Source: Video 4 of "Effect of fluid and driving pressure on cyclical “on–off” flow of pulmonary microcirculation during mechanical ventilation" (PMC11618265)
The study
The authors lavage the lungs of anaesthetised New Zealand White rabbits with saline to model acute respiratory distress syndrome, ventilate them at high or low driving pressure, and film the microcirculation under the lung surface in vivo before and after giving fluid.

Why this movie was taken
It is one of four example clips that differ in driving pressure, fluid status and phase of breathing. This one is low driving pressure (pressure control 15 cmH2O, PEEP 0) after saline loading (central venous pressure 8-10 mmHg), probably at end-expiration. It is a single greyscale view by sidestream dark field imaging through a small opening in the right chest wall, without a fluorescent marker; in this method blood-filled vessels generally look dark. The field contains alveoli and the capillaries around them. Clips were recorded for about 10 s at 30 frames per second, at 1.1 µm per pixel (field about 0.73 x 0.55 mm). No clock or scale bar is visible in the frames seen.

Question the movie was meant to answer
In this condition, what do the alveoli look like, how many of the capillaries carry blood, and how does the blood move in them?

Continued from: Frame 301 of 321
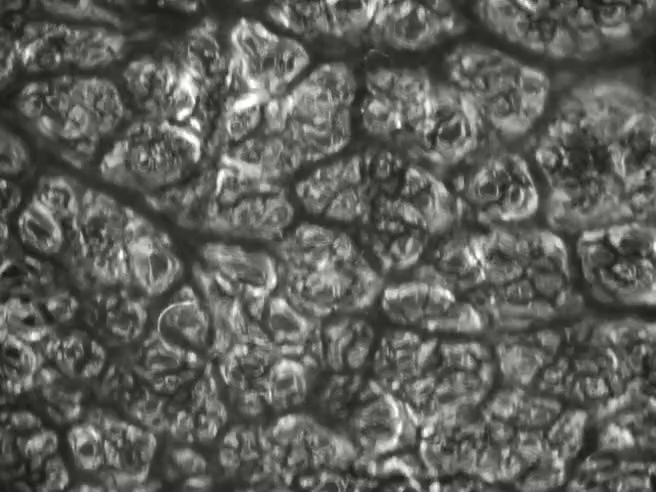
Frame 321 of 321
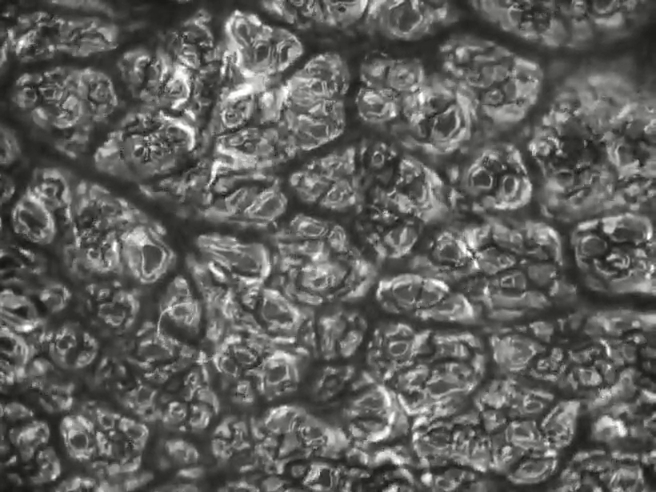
The lung settles back into its breath hold and its heartbeat rhythm, so the latest jerk was probably not the start of a breath. Over about 0.7 s the pleura drifts about 13 µm in the same direction and swings back twice, by about 3 µm and a quarter second apart, and the tissue area stays within about 0.1%. The recording therefore ends after about 10.7 s, or longer if moments were skipped, without detectable inflation.

As the motion blur clears within 0.1 s, fine dark partitions reappear across many alveolar faces and then travel with the tissue. In the crescent-capped alveolus, pale islands again stand out in a dark mesh. This fits widespread blood-filled capillaries, as raised venous pressure would favour, although some lines may be septa or folds. The broad vessels also stay filled.

The faint curved edge still lags behind the tissue, supporting a bubble or fluid above the pleura. Overall, small, uneven alveoli probably keep some air and a filled capillary bed, and the heart keeps rocking them, but red-cell flow remains unproven, and no fraction of perfused capillaries can be given.

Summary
Beneath the rabbit's pleura, air-filled alveoli share walls with a capillary mesh fed by arterioles and drained by venules. Alveolar pressure squeezes these capillaries, while vascular filling holds them open. From 0 to 10.7 s (nominal; a few moments seem to have been skipped) the lung took no detectable breath, which suggests a breath hold. The movie does not report its phase. The order of the paper's files makes end-inspiration more likely than end-expiration, so alveolar pressure could be near 15 cmH2O rather than near zero.

The main movement is the heartbeat: the pleura swung to and fro by about 6–10 µm roughly four times a second (near 245 per minute) through most of the clip. Beneath that rhythm it drifted about 0.3 mm one way. An abrupt jerk at about 4.8–5.0 s threw the surface about 30 µm; its sideways part and its strain then recoiled within 0.1 s. A second jerk, at about 9.8–10.0 s, did not recoil. Neither inflated the alveoli.

The broad branches stayed dark, so they probably remained blood-filled. Finer dark partitions persisted on many alveolar faces, consistent with filled capillaries. A curved edge, at times a full ring about 55 by 65 µm, stayed fixed while tissue passed under it, so it lay above the pleura.

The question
The movie answers this partly. Frames 1, 97, 259 and 321 show alveoli of uneven size, some with one clear rounded outline and others crumpled or subdivided, which fits patchy collapse or liquid, or a capillary mesh over larger alveoli. The same frames show dark lines across many alveoli, so blood-containing capillaries are probably widespread. Septa and folds can look alike, so I cannot give a fraction or count of perfused vessels.

Blood movement is not answered. No red cell or plasma gap could be followed, and streaks during the jerks were motion blur (frames 146 and 301). In one broad branch, with tissue motion removed, no texture travelled along the vessel, whereas in a steadier companion clip (Additional file 5) texture in a broad vessel crept along at about 14 µm/s. Blood here could be too uniform, too fast for 30 frames per second or too blurred by the heartbeat to track, so this is not evidence of stasis. The authors describe a high density of perfused capillaries for both clips in this condition, with rapid, continuous flow at end-expiration and a few sluggish vessels at end-inspiration; this movie alone can neither confirm nor refute that.

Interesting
1. *Smooth, rounded alveoli lie directly beside crumpled or subdivided clusters.* Surfactant loss or liquid may vary over tens of micrometres, with shared walls concentrating stress where the two meet. Healthy rabbit lungs also show wide differences in alveolar size [PMC3966245], so the contrast is clear but the cause is uncertain. Stepwise PEEP with optical coherence tomography of the same field could separate collapse from flooding.

2. *From first to last frame, the surface turned by about 3.6 degrees and its area shrank by about 4%, almost all along one direction and mostly after the first jerk.* Shortening along one axis fits shear or compression against the probe better than even gas loss, though slow local gas loss could contribute. My confidence is moderate. Tracking many alveoli during longer holds, with different probe contact, would test it.

3. *The heartbeat moves the pleura by about the width of a capillary with every beat.* Each stroke blurs fine detail, so much of the apparent flicker in the capillary mesh follows tissue speed. Capillaries might also be stretched slightly by each beat, but that is a guess. Heart-gated filming, or labelled red cells with an electrocardiogram, would separate cardiac motion from red-cell flow.

